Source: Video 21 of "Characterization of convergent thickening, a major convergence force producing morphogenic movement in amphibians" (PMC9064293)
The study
The authors use explants of Xenopus laevis gastrulae, tissue affinity assays and surface tension and force measurements to study how the involuting marginal zone (IMZ, the ring of tissue around the vegetal endoderm) helps to close the blastopore.

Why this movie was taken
It follows how two neighbouring deep tissues behave without their covering epithelium. The explant is deep dorsal IMZ (presumptive mesoderm) plus deep non-involuting marginal zone (NIMZ, ectoderm), about 90° of the marginal zone, held under a cover glass; ventral explants were filmed separately for comparison. No treatment or fluorescent marker is described; the image is greyscale, 20X, Olympus IX70. Single panel; the caption does not say which end is IMZ. Stages 10.25 to 14, 1.5 min per frame (the file repeats frames). The printed clock is time of day, 13:58:16 to 21:37:49, somewhat longer than the caption's 1 to 7.25 h after gastrulation onset. White bar 200 µm.

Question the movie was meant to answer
How do the deep dorsal IMZ and NIMZ move relative to each other, and how does the explant's shape change over time, if at all?

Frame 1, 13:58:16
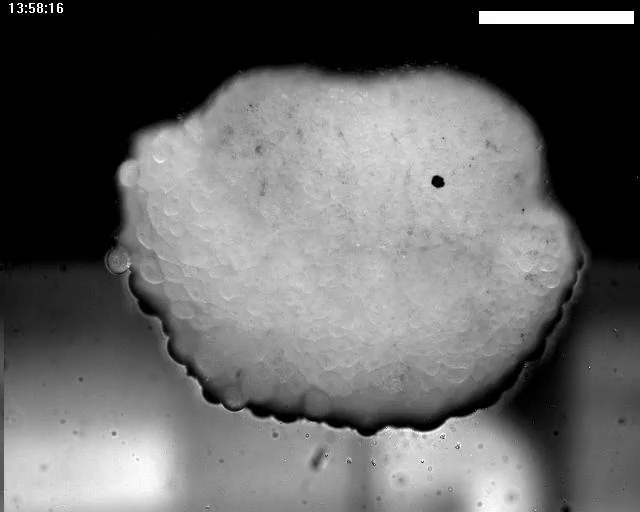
This explant is two adjoining deep tissues from the dorsal marginal zone: IMZ, fated to become mainly notochord and somitic mesoderm, and NIMZ, prospective posterior neural ectoderm. In the intact gastrula, deep IMZ cells first undergo convergent thickening, narrowing around the blastopore while the tissue deepens, and then roll inside. From mid-gastrulation, dorsal mesodermal cells intercalate mediolaterally, using polarised protrusions, actomyosin, cadherin adhesion and planar polarity signals to narrow and lengthen the axis. NIMZ cells intercalate radially to spread the ectoderm, and later converge and extend too. With the epithelium removed and no vegetal endoderm to roll over, the movie asks which shape changes the deep cells generate themselves, and how the two tissues move relative to each other.

At the start the explant is a broad, compact mass, about 600 by 470 µm, with no elongated axis yet. Rounded cells bulge along the scalloped lower margin and both flanks, as expected of exposed deep cells not yet compacted into a smooth surface. The cells look finer-grained and more pigment-flecked toward the smoother, lobed margin, and coarser opposite. That lobed part is probably NIMZ and the coarser part IMZ, with the flank notches perhaps near their border, but only later behaviour can test this.

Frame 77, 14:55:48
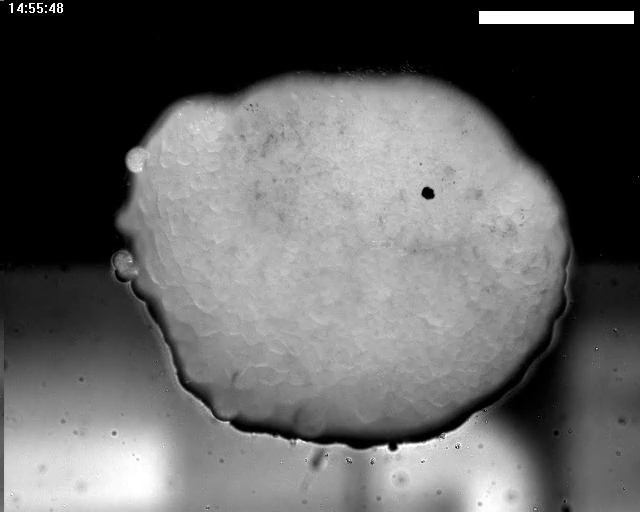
Over this first hour the coarser flank tissue spreads along both sides of the lobed part, as IMZ would if it were starting to envelop NIMZ. Each shoulder advances about 25–30 µm toward the lobe's tip, mostly before about 14:45, so one notch nearly disappears and the other is shallower and shifted inward. The lobe's surface is drawn the opposite way: a dark spot on it moves about 15 µm toward the coarser tissue and toward the midline. In the paper's ventral explant, coarse-celled tissue also advances on finer, pigment-flecked tissue, and the caption calls this IMZ engulfing NIMZ. That favours coarse being IMZ here too. Notch closure by surface tension could contribute, and any covering at depth is hidden.

Convergence and extension have hardly begun: the explant stays about 585 µm wide and 470 µm long until about 14:50. Meanwhile bulging cells along the coarser margin flatten against their neighbours and the lobe loses its central dip. This is what tissue surface tension would produce, as cells maximise cadherin contacts and reduce free surface. A few cells on one flank stay round and loosely attached.

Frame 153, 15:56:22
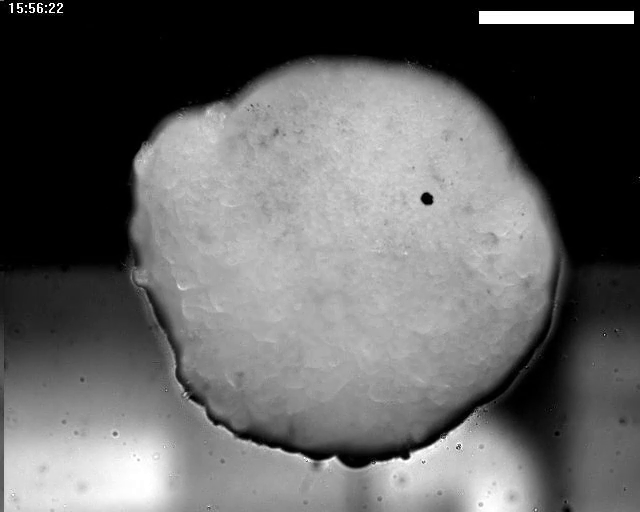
The flanks now reverse: from about 15:00, when the movie itself is stamped stage 10.5, the coarser shoulders stop advancing along the lobe and slip back about 15–20 µm by 15:56. The notches begin to reopen, one of them sharpening late. So the initial envelopment of probable NIMZ by probable IMZ is being undone. The paper's caption for the ventral explant reports no such reversal at this stage, so it is probably tied to dorsal tissue behaviour.

Convergence and extension begin at nearly the same time, from about 14:50: the explant narrows from about 585 to 555 µm and lengthens from about 475 to 515 µm. In other dorsal explants, mediolateral intercalation begins at stage 10.5, following convergent thickening (PMC5896886), so it may be pulling the flanks back and inward. A fall in IMZ's affinity for NIMZ could also contribute, and individual intercalations cannot be resolved. Pigment flecks on one coarser flank shift toward the midline, so inner tissue moves as well as the outline.

Surface tension also turns a broad mass into a disc, so only elongation past round would be decisive. The two loosely attached flank cells flatten into the margin, showing continued adhesive compaction.

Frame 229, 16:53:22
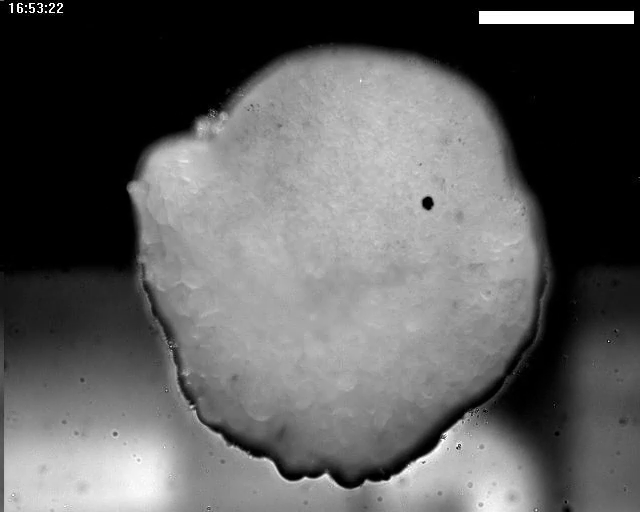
The deep tissue now actively converges and extends while the coarser flanks keep withdrawing from the lobe. The explant passes the round shape that surface tension would favour, narrowing from about 555 to 530 µm while lengthening from about 515 to 560 µm, in small steady steps. The coarser end accounts for most of the gain, tapering and pushing its tip out about 25–30 µm, roughly twice the advance of the lobe. In mid-gastrula dorsal mesoderm, mediolateral intercalation is known to drive such lengthening, which agrees with this end being IMZ, though single intercalations are still not resolved.

Both shoulders draw back by about 25–30 µm, one mostly in the second half hour as its notch deepens. Surface cells on the flanks move back with the outline, so this is retreat of the tissue itself, and the reversal of its early spread along the lobe is now plain. Unequal convergence of the two tissues could help open the notches, as could a boundary between tissues that no longer spread over each other. A few cells loosen in the deepening notch, and cells bulge at the advancing tip, so the margin is no longer simply smoothing.

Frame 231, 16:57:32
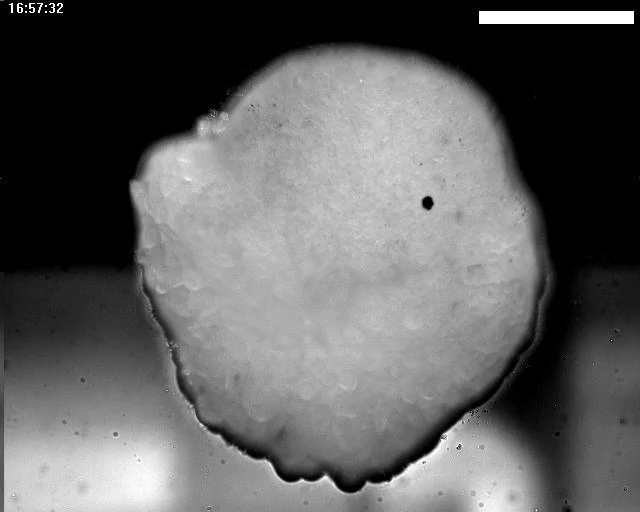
The deep tissue keeps its shape and arrangement over these four minutes, with at most a slight continuation of its extension. The bulging cells at the coarser, probably IMZ, tip sit a few micrometres farther out, about what the previous hour's rate of lengthening predicts but close to the limit of measurement. The width, the flank notch and the loose cells in it are essentially unchanged, and the same surface cells can be recognised near the advancing end without a clear exchange of neighbours. Some of their rounded edges stand out more, but a small change in focus or surface relief could explain that.

This stillness fits slow, collective remodelling: in dorsal mesoderm, cells typically take tens of minutes to wedge between one another, while contractile pulses and protrusions work over minutes. The interval neither strengthens nor weakens the case for unequal convergence, and shows no sudden tissue contraction or engulfment.

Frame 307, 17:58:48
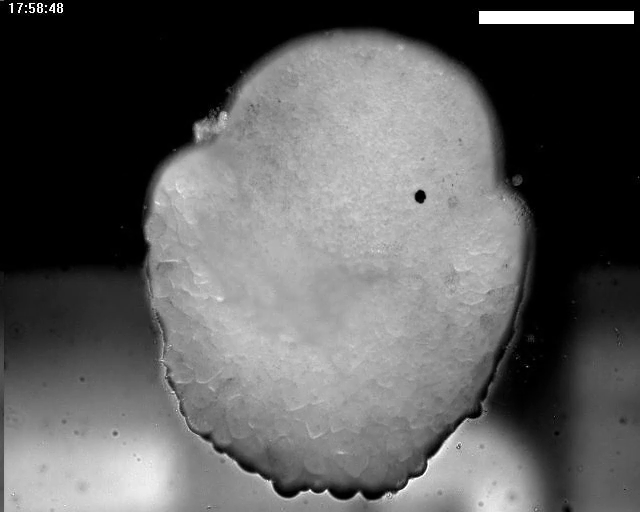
The deep tissues keep converging and extending over this hour, and the explant is now clearly longer than wide: it narrows from about 540 to 500 µm and lengthens from about 580 to 610 µm. This gradual departure from roundness strengthens the case for active, oriented rearrangement working against surface tension, probably intercalation, although no neighbour exchange can be followed.

The reversal continues most clearly on one flank, where the shoulder's surface cells move about 30 µm away from the lobe and toward the midline. Probable IMZ is therefore still vacating the sides of probable NIMZ rather than enclosing it. Inside the outline, lobe tissue streams about 10 µm toward its tip while the coarser end's cells stream about 20 µm the other way, so the two ends are separating. The coarser tip now fills out and blunts as it advances, and the lobe's tip gains about 20 µm, so neither end leads consistently. Some convergence may also go into thickness, but depth is not visible.

A step sharpens on the second flank while the first notch persists, so the tissues remain distinct. Jutting shoulder cells flatten in, showing continued cohesion.

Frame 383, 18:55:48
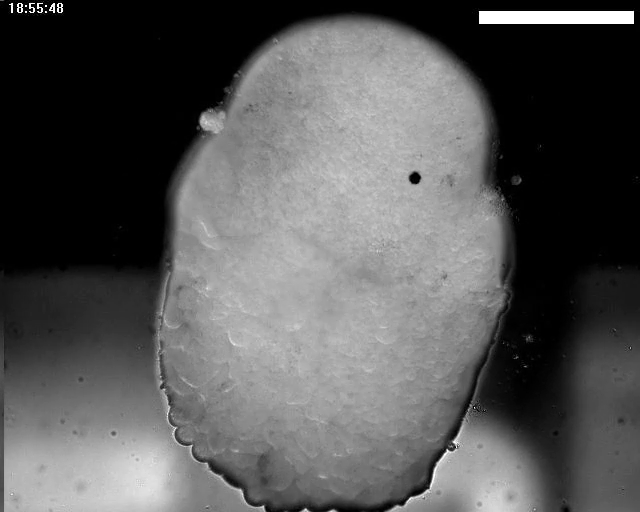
The deep tissue keeps converging and extending, with no sign of slowing: both flanks draw in steadily and the explant narrows from about 500 to 450 µm. It lengthens from about 605 to at least 640 µm, a minimum because the coarser tip has left the field. The coarser tissue supplies most of the narrowing, and still gains length at its tip, so the thickening I suggested need not absorb most of its convergence.

The lobe is largely carried outward: a dark spot on it moves about 25 µm, roughly keeping pace with the lobe's tip. Extension is therefore probably concentrated nearer the border and in the coarser tissue, favouring IMZ identity there, though not proving it.

One coarser shoulder shrinks into a slope as its cells move roughly 30 µm away from the lobe and in toward the midline. This continues the withdrawal of the flanks; with convergence bringing the two widths closer, the notch becomes shallower without renewed spreading over the lobe. Cells there flatten into a smooth surface, while loose material in the notch rounds into a ball, as self-adhering but excluded cells would. Other cells still bulge lower down that flank.

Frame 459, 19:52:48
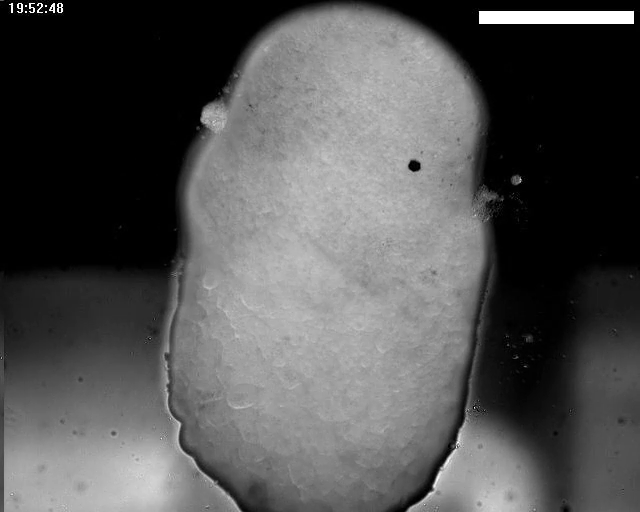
The deep tissue keeps converging at a steady pace, narrowing from about 450 to 405 µm across the middle, and it now forms a nearly parallel-sided column. The lobe's tip advances another 15 µm or so. The opposite tip is out of view, so total length (at least 655 µm) and that end's share are unknown.

The surface texture shows that interior tissue deforms too. Lobe tissue, with the dark spot on it, moves about 15 µm toward its tip, while the coarser tissue streams the other way, by about 17 µm near the far end. The band between them stretches along the axis by roughly 15%, and the coarser tissue by a similar amount. A pigmented patch nearer the flank moves toward the midline. This fits mediolateral intercalation, although neighbour exchange remains unresolved. It also refines my last note: tissue on both sides of the probable border extends, unless the finer, probably NIMZ side is being stretched by its neighbour.

Bulging cells flatten into smoother flanks, and one jutting shoulder corner disappears late, continuing adhesive compaction. On the other flank a shallow constriction appears below the old shoulder. Along with an oblique furrow across the middle, it may mark the border, with no sign of engulfment.

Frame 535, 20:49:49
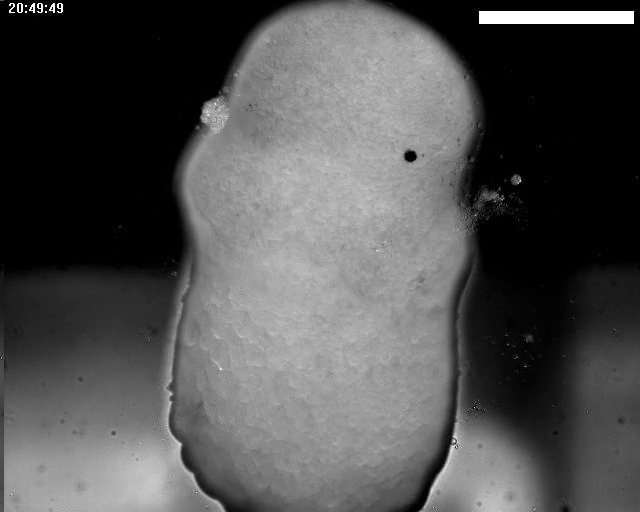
The deep tissue keeps converging and extending this hour, but unevenly: the middle and coarser parts narrow from about 400 to 360 µm, while the lobe stays about 325 µm wide. The coarser end widens where it leaves the field, and a bump on its flank moves about 20 µm tipward, so this end keeps advancing out of view.

Lobe tissue, including the dark spot, moves about 13 µm toward the lobe's tip, while coarser tissue moves 10–20 µm the other way, faster farther from the lobe. The middle band between them stretches by roughly 15%, with about 10–15% in the coarser tissue and less in the lobe. Extension thus spans the middle band and the probable IMZ. The band's lobe side is probably NIMZ, where dorsal neural tissue is known to converge and extend shortly after the mesoderm starts (PMC5896886). Neighbour exchange remains unseen, and passive stretching is possible.

This band bulges on one flank between the old notch and a deepening waist; opposite, the notch by the debris deepens gradually. Either constriction could be the border. The oblique furrow fades within about 20 minutes, so it was a poor border marker. No engulfment appears.

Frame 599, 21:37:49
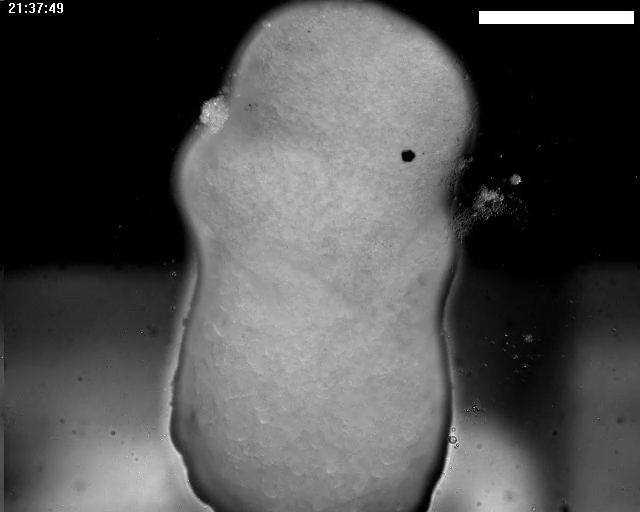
The deep tissue keeps converging over these last 48 minutes, but most strongly at the waist, which draws in gradually from about 350 to 325 µm. The middle band loses only about 15 µm, the lobe less, and the widest coarser tissue stays near 365 µm.

Extension is now one-sided. The dark spot and the tissue around it have nearly stopped, and the lobe's edge no longer visibly advances where it meets the end of the field. The coarser tissue still moves about 10–17 µm outward, so the middle band between it and the nearly stationary lobe keeps stretching, by roughly 15%. The coarser end therefore continues extending out of view while its cells smooth into the margin. The lobe's earlier advance and its present pause may partly reflect mechanical coupling to this neighbour.

The waist lies close to the change from fine- to coarse-textured cells, making it a plausible candidate for the NIMZ–IMZ border. Overall, after early flank spreading was reversed, both tissues have narrowed and lengthened end to end. Neither epithelium nor vegetal endoderm is required for that; individual intercalations remain unseen.

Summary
Deep IMZ and NIMZ cells, still joined across their border, move in two phases without epithelium or vegetal endoderm. From 13:58:16 to about 14:50, coarse, probably IMZ flanks spread 25–30 µm along both sides of the finer, probably NIMZ lobe, as in early engulfment, while exposed cells flatten together. Width and length hardly change. At about 15:00, stamped stage 10.5, the flanks reverse and then withdraw for several hours. Convergence and extension start at nearly the same time. By 16:53 the explant has passed round, so an oriented active process must oppose surface tension. In dorsal explants, convergent thickening is known to give way to mediolateral intercalation from stage 10.5 (PMC5896886). Here individual exchanges are unresolved.

Width falls from about 585 µm to 500 µm by 17:58:48 and 405 µm by 19:52:48. Length grows from about 470 µm to 610 µm by 17:58:48, then beyond the field. Surface texture streams apart toward the two ends, so tissue within the outline stretches too. By 21:37:49 a 325 µm waist lies between the fine-textured end, nearly stopped, and the coarser end, still moving outward.

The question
The tissues first overlap more, then separate: IMZ flanks advance along NIMZ until about 14:50–15:00, retreat, and the two ends then move apart while staying attached. The paper's caption for the ventral explant reports engulfment with no reversal at stage 10.5, so reversal is the dorsal difference. The shape changes from a broad mass (13:58:16) through a near-disc (15:56:22) and an oval (17:58:48) to a column (19:52:48) with a waist (21:37:49).

The movie answers the shape question clearly, although final length is only a minimum (about 660 µm). The reversal is clear at the flanks. Tissue identities rest on texture and likeness to the ventral movie, the border is unmarked, and covering or sliding at depth would be hidden. One explant of each kind cannot show how variable this is.

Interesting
1. Flank reversal and the start of convergent extension fall within minutes of each other near stage 10.5. Intercalation may pull the flanks back, or dorsal IMZ may lose affinity for NIMZ. I am confident of the timing, unsure of the cause. Blocking planar polarity, or testing affinity before and after stage 10.5, would separate these.

2. Narrowing speeds up, from almost none before 14:50 to roughly 30 µm/h until 17:58 and 50 µm/h over the next two hours. Intercalation may spread or strengthen as more cells join. I am fairly sure of the change, unsure of its cause. Membrane-labelled cells and force measurements at these times would test this.

3. The band around the probable border keeps stretching to the end, even after the lobe stops, and a waist forms nearby. NIMZ there could extend actively or be pulled by IMZ, and the waist could mark stronger convergence or a tense boundary. I am moderately sure of the stretching, which rests on tracked texture; confidence in its meaning is low. Lineage labels and cuts at the waist would help.

